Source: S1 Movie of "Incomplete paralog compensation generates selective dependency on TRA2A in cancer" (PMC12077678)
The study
The authors remove or reduce TRA2A, its paralog TRA2B, or both in human cancer cell lines using CRISPR knockout or CRISPR interference (knockdown), and examine growth, RNA splicing and the cell cycle.

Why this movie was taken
To follow single NCI-H23 cells through mitosis. Green is H2B-mNeonGreen, marking chromatin; magenta is SPY650-tubulin dye, marking alpha-tubulin. Cells were synchronised with thymidine for 24 h, released, and imaged every 5 min on a widefield microscope with a 20X objective. Four panels each follow one cell: top left is a control cell; the other three appear to be TRA2A knockdown cells, although the caption does not state their treatment. Each clock is set relative to the start of mitosis and appears to read hours:minutes. Panels do not all run to the last frame. The scale bar is probably 10 µm, as in the matching figure; the movie caption does not give it.

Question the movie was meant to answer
How do chromatin and tubulin change in each cell over time, and does the course or outcome differ between the control cell and the others?

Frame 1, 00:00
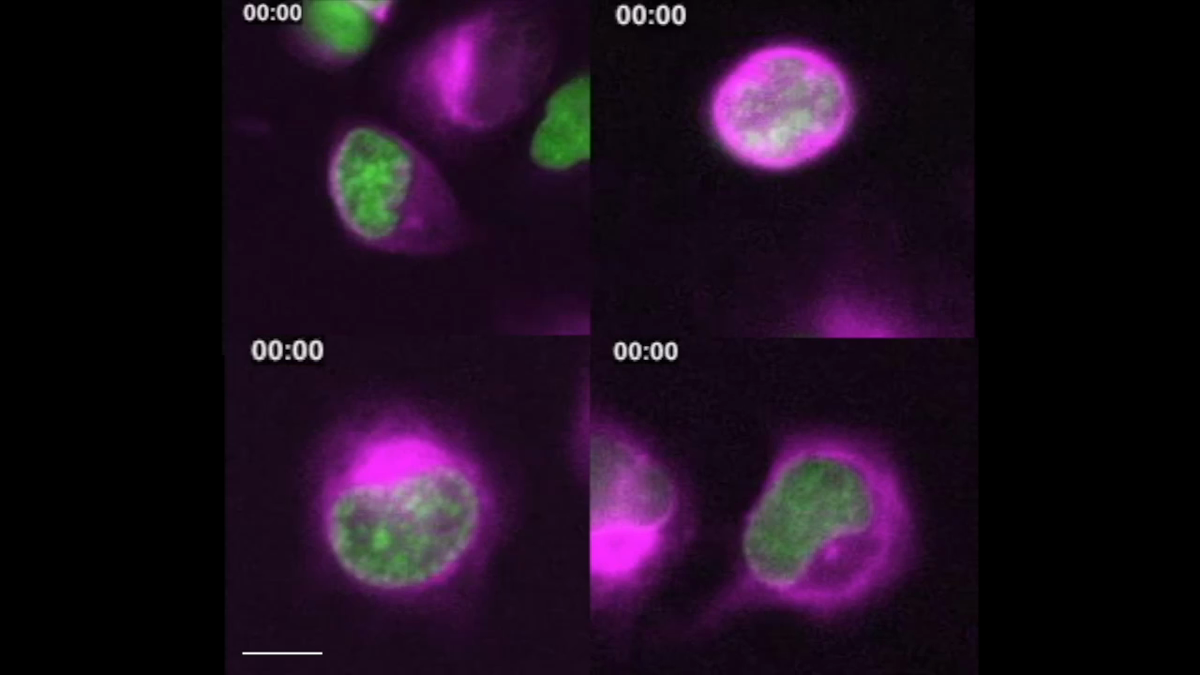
These NCI-H23 lung cancer cells are at the threshold of mitosis, when a cell normally condenses its replicated chromosomes, dismantles its interphase microtubules and builds a bipolar spindle from two centrosomes. Once every kinetochore is attached, the spindle checkpoint is satisfied, sister chromatids separate and cytokinesis makes two cells. H2B-mNeonGreen reports the chromatin and SPY650-tubulin the microtubules. TRA2A and TRA2B control exon choice in many transcripts, so losing TRA2A could disturb division indirectly, through misspliced mitotic regulators; the movie asks whether that alters its timing or outcome.

No cell has a spindle or metaphase plate yet, and each chromatin mass keeps a smooth nuclear outline, so the nuclear envelopes are probably still intact. The control cell's chromatin is coarsely clumped, as expected in prophase, while its cytoplasm still tapers to one side. Among the presumed knockdown cells, the top-right one is already round, with patchy chromatin inside a tubulin-rich rim. The two lower cells have indented nuclei: one packs dense tubulin against the indentation, and the other holds a small tubulin focus there, probably the centrosome. That last cell's chromatin is the most even, so the cells may not share exactly the same stage at time zero.

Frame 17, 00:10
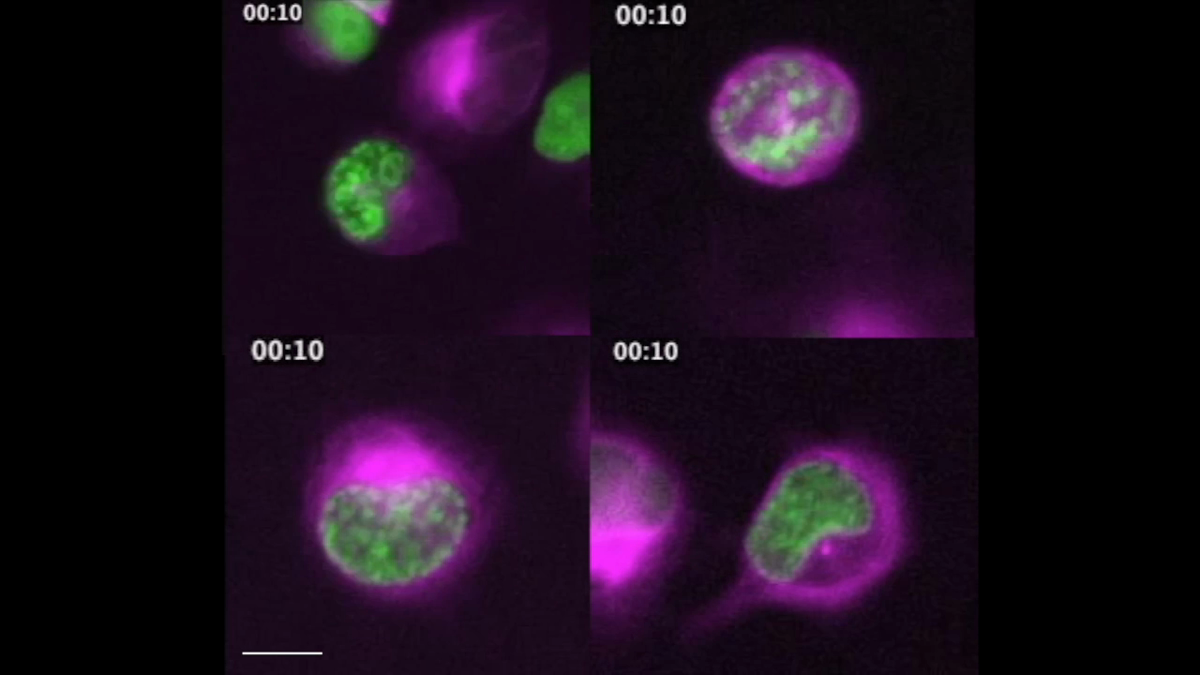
All four cells are still in early mitosis, compacting their chromosomes, but they are at different points. This is the work of condensins, with Cdk1 driving it, as known from other cells. In the control cell, H2B has resolved from coarse clumps into bright threads and loops with dark gaps between them, consistent with late prophase. Tubulin now gathers in the notch beside the chromatin, probably where centrosomes are nucleating more microtubules.

The round, top-right presumed knockdown cell has gone further: its chromatin has separated into distinct clumps around a central tubulin patch, and its tubulin rim has weakened. Its nuclear envelope has probably broken down, letting microtubules in among the chromosomes, although tubulin above or below them could look similar in widefield.

The lower-right cell turns from even to granular chromatin beside a sharper tubulin focus, so condensation is only starting there. The lower-left cell barely changes. None has a clear bipolar spindle, and this spread of starting stages means a lag here is not yet evidence of a knockdown effect.

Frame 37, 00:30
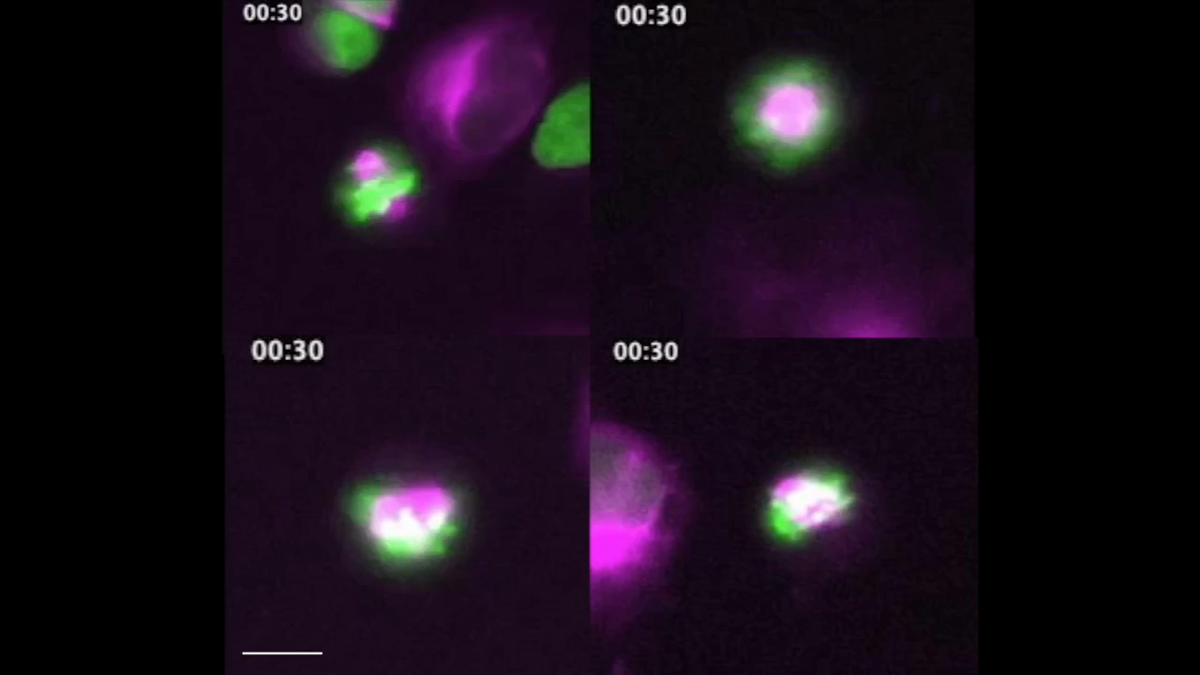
All four cells have now entered prometaphase, when the nuclear envelope is gone and microtubules can capture chromosomes. The control cell builds a bipolar spindle: a tubulin focus appears among its chromosomes by 00:15, two foci flank them by 00:20, and by 00:30 H2B is gathering into an uneven band between the poles. This is congression, probably driven by kinetochore attachments and chromosome-arm motors.

The top-right presumed knockdown cell, already open at 00:10, instead surrounds one central tubulin mass with radiating chromosome arms, then a chromatin halo. That could be a monopolar spindle, or a bipolar one seen end-on.

The two lower cells stay in prophase until 00:20, then lose their smooth nuclear outlines by 00:25 as tubulin clears from their cytoplasm and concentrates over the chromatin. The lower-right cell probably starts with two separated poles: at 00:25 one tubulin mass fills the old nuclear notch, where its centrosome sat, and another lies on the far side of the chromatin, before both overlap the chromosomes at 00:30. The lower-left tubulin is one elongated mass without distinct poles. Neither has a plate, but they have had only 5–10 minutes since envelope breakdown, so a defect cannot be claimed yet.

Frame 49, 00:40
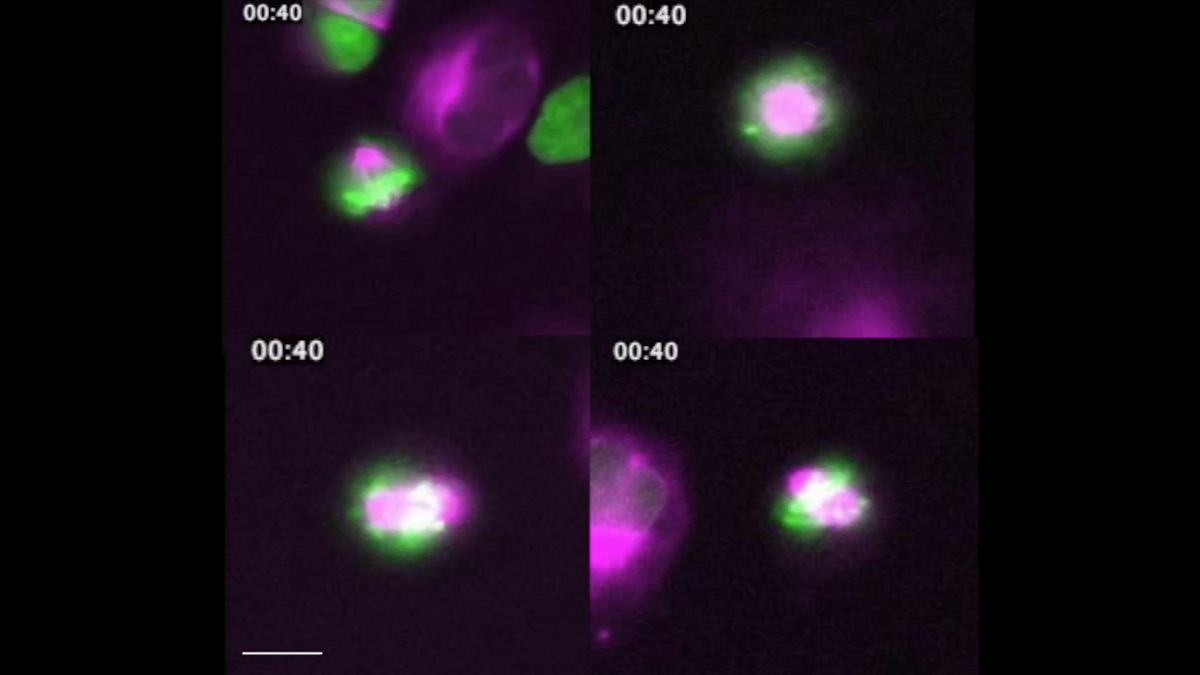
The two lower presumed knockdown cells are organising bipolar spindles, while the control cell completes most of its congression. In the control, H2B has tightened into a slanted, straight plate-like band by 00:35, about 25 minutes after probable envelope breakdown. Microtubules taper from the band to one strong pole, and the opposite pole weakens by 00:40, probably because the spindle is tilted out of focus.

The lower-right cell shows its two tubulin masses apart again by 00:35, with chromatin between and beside them, running across the spindle axis by 00:40. The lower-left cell's tubulin stretches along one axis, a likely early spindle. Its H2B gathers off-centre as an uneven band, while two or three H2B-positive bodies stay toward one end, probably chromosomes that have not yet congressed. Both cells reach this stage within 15 minutes of probable envelope breakdown, so stragglers this early are expected and their lag mostly reflects a later start.

The top-right cell keeps its chromatin halo around one tubulin mass. A chromatin projection at 00:35, then a small bright spot at the rim, suggests a chromosome not gathered with the rest. Monopolar and end-on spindles both remain possible. No cell has begun anaphase.

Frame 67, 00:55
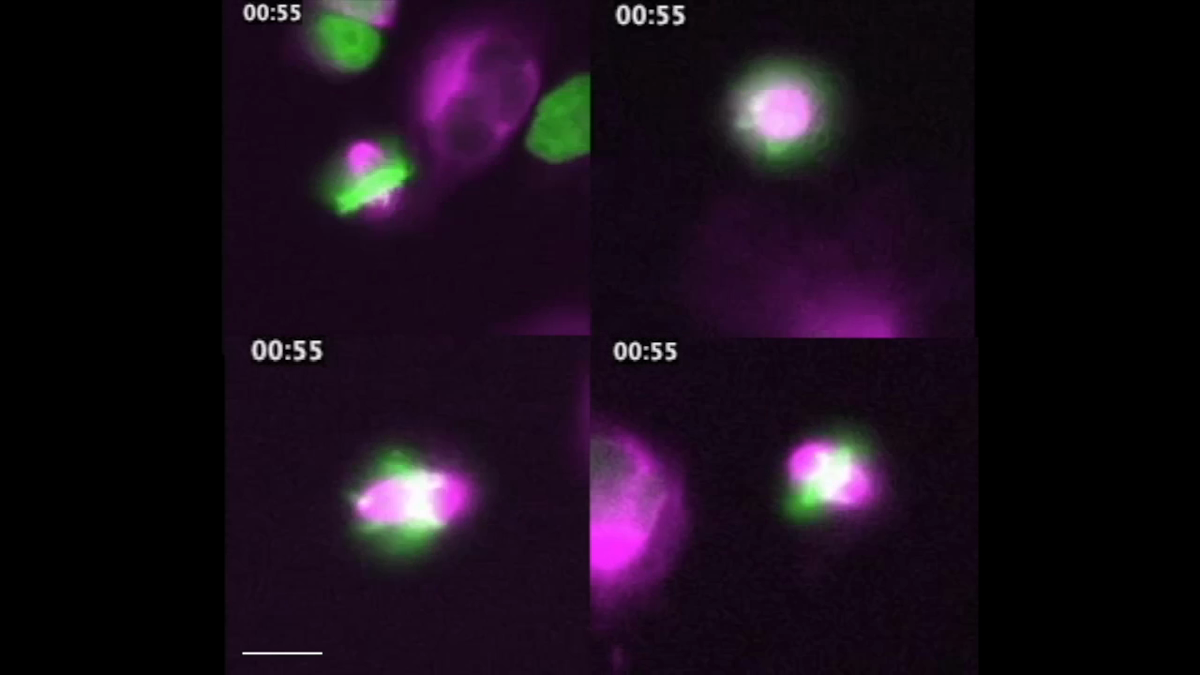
The control cell is holding in metaphase. Its straight H2B plate, already in place at 00:40, keeps nearly the same thickness and only lengthens slightly by 00:55, with tubulin again stronger on its far side, which supports a second pole that had only tilted out of focus. Sister kinetochores are probably under balanced tension, but with no separation yet the checkpoint may still be active.

The two lower presumed knockdown cells also consolidate bipolar spindles. The lower-right cell now has two rounded tubulin masses flanking a broad chromatin band. The lower-left cell gathers most of its chromatin between its poles, yet two small H2B-positive bodies remain close to one pole by 00:50–00:55, some 6–7 µm from the band if the bar is 10 µm. These are probably chromosomes that have not congressed. Entering prometaphase later, neither cell is clearly delayed.

The top-right cell, the earliest to open its nucleus, usually shows a halo around one tubulin mass. At 00:50, however, part of its chromatin forms a straight bright bar at one edge with faint tubulin beyond it, so this is probably a nearly end-on bipolar spindle that rocks. Delayed congression is plausible, though an end-on plate could hide alignment.

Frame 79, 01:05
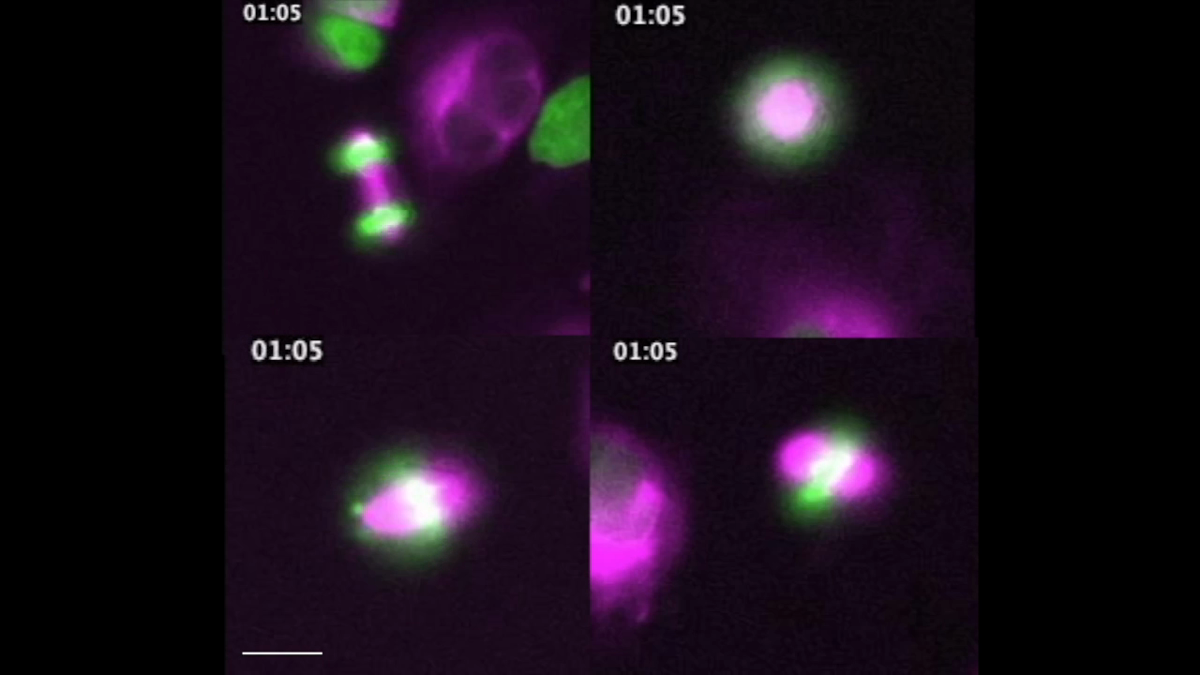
The control cell has passed the spindle checkpoint and separated its sister chromatids. APC/C-Cdc20 probably triggered this by destroying securin and cyclin B, freeing separase to cut cohesin. The single plate splits into two ragged chromatin sets by 01:00. By 01:05 these are compact, well-separated masses with no visible bridge or laggard, joined by a tubulin bundle. That bundle is the central spindle, whose antiparallel microtubules help position the cleavage furrow. Anaphase began about 45–50 minutes after probable envelope breakdown.

The presumed knockdown cells all remain before anaphase. The lower-right cell sharpens its chromatin into a plate between two poles. In the lower-left cell, the brighter H2B-positive body now sits just beyond the tubulin of one pole, as expected of a polar chromosome trapped behind it; its unattached kinetochores could hold the checkpoint on. Both are only about 40 minutes past breakdown, so not yet late. The top-right cell, open since 00:10, has now been overtaken by the control. At 01:00 its chromatin brightens on one side with faint tubulin beyond, another probable glimpse of a tilting bipolar spindle, before the halo returns at 01:05.

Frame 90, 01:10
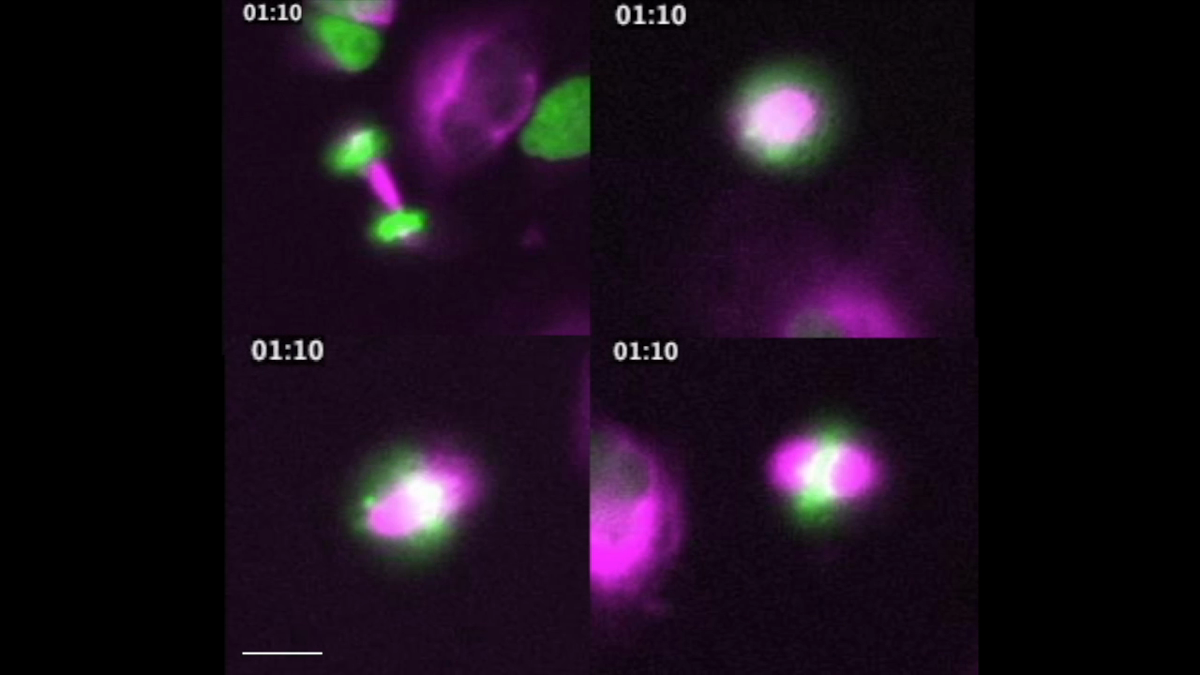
The control cell is moving from anaphase towards cytokinesis. Its two H2B masses move about a fifth further apart, while tubulin fades at the poles and the broad midzone bundle narrows into a dense rod. Spindle elongation, probably driven by midzone microtubule sliding and cortical pulling, would separate the chromatin. An ingressing actomyosin furrow is probably compacting the central spindle, helped by crosslinkers such as PRC1, although neither marker shows the membrane. No H2B bridge is visible.

The presumed knockdown cells remain before anaphase. The lower-right spindle rotates slightly, its chromatin still a single, somewhat curved band between two poles. In the lower-left cell, the H2B spot stays beside the same pole, strengthening the case for a persistently uncongressed chromosome. The top-right tubulin mass shifts off-centre and becomes slightly oval, with brighter chromatin along one side. That suggests spindle tilting or chromosome movement, but still no resolved second pole. At least an hour after probable envelope breakdown, this cell is now slower than the control.

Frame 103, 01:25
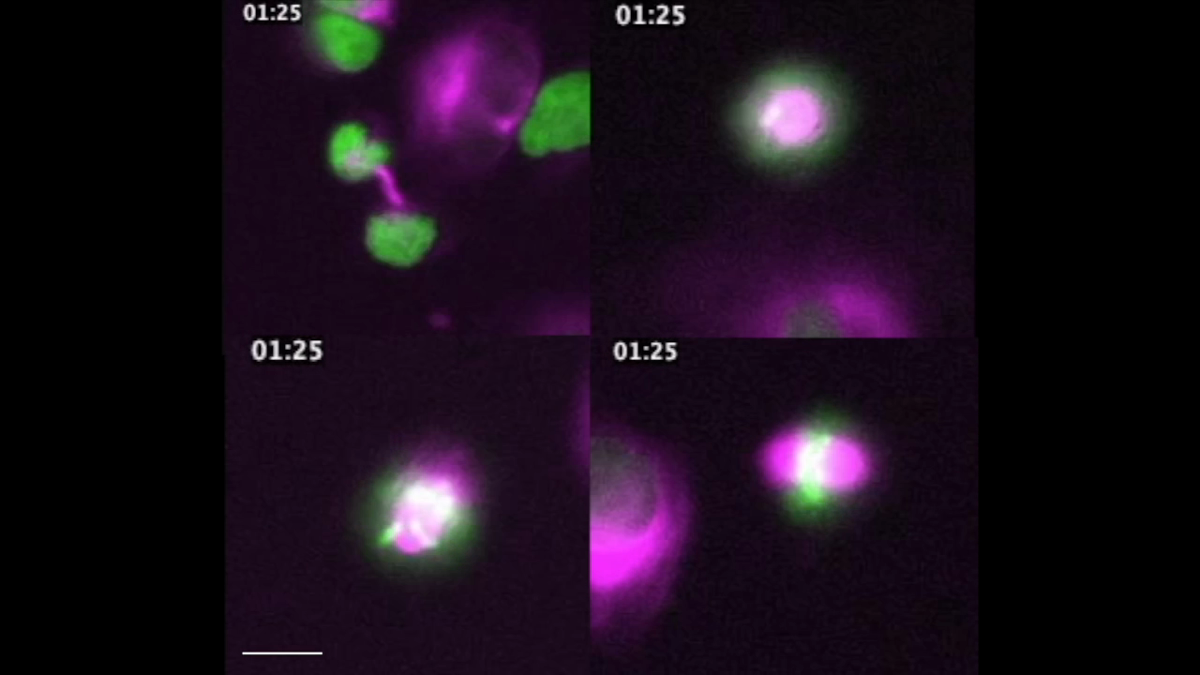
The control cell is completing division: its daughters re-form nuclei while a microtubule bridge still joins them. The midzone rod thins and bends by 01:20, as expected when a closing furrow compacts it towards a midbody. Between 01:20 and 01:25 the H2B masses swell, dim and smooth out, one becoming lobed around tubulin. This marks telophase decondensation, probably with envelope reassembly as Cdk1 substrates are dephosphorylated; abscission is not evident.

The presumed knockdown cells are all still before anaphase. The lower two are now about 60 minutes past probable envelope breakdown, modestly beyond the control's 45–50. The lower-right cell keeps its plate between two poles, so any remaining attachment fault is hidden. In the lower-left, the spindle foreshortens and H2B breaks into uneven patches, with a rod projecting beside one pole, probably uncongressed chromosomes sustaining the checkpoint.

In the top-right cell, tubulin briefly extends on both sides of a chromatin band at 01:15, then looks round again. This favours a rocking, nearly end-on bipolar spindle over a monopolar one.

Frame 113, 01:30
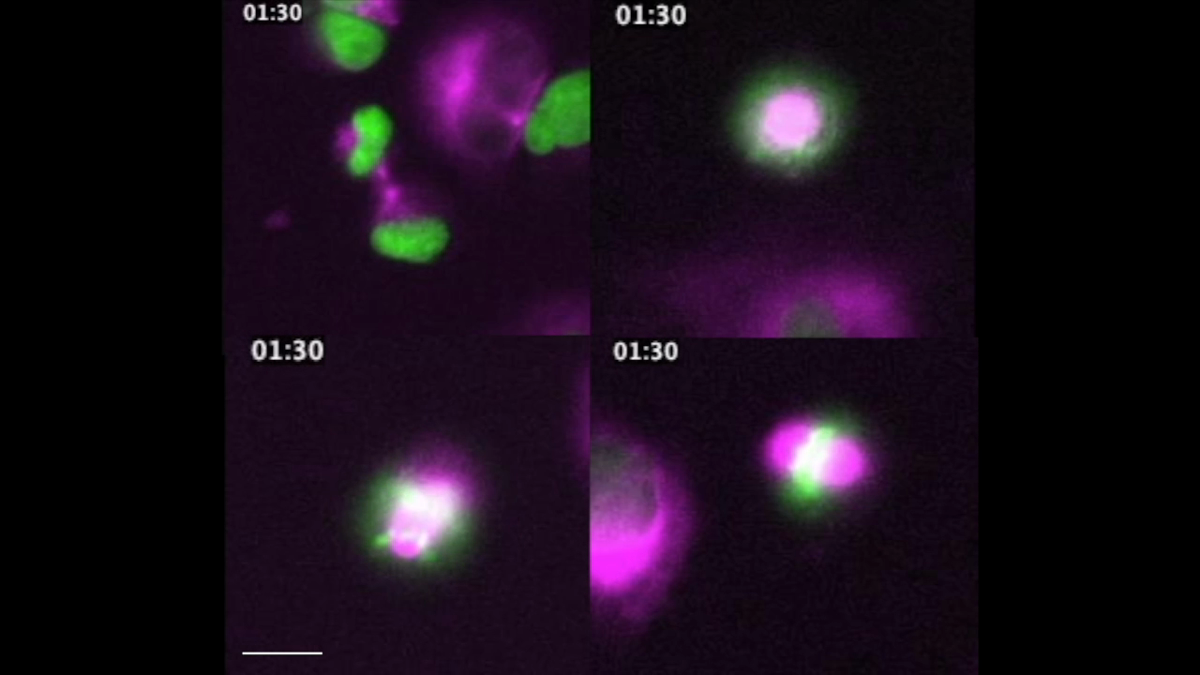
The control daughters are rebuilding their interphase microtubule arrays while the bridge between them matures. Its thick tubulin rod has thinned to a strand with a bright focus, probably the midbody, where antiparallel microtubules stay packed after furrowing. Tubulin fans from near that focus toward one daughter nucleus, and gathers in the hollow of the other, now kidney-shaped nucleus, on the side away from the bridge. The latter is probably centrosomal nucleation resuming as Cdk1 activity falls. The strand persists, so abscission is not evident. H2B is bright and sharp-edged again, so its dimming at 01:25 was at least partly focus or nuclear tilt, not decondensation alone.

The presumed knockdown cells still show no anaphase, about 65 minutes after probable envelope breakdown in the lower two and 80 or more in the top-right. The lower-right spindle tilts with its single plate intact. The lower-left cell keeps H2B beside one pole, consistent with continued checkpoint signalling. The top-right cell remains a chromatin halo around round tubulin, its geometry unresolved.

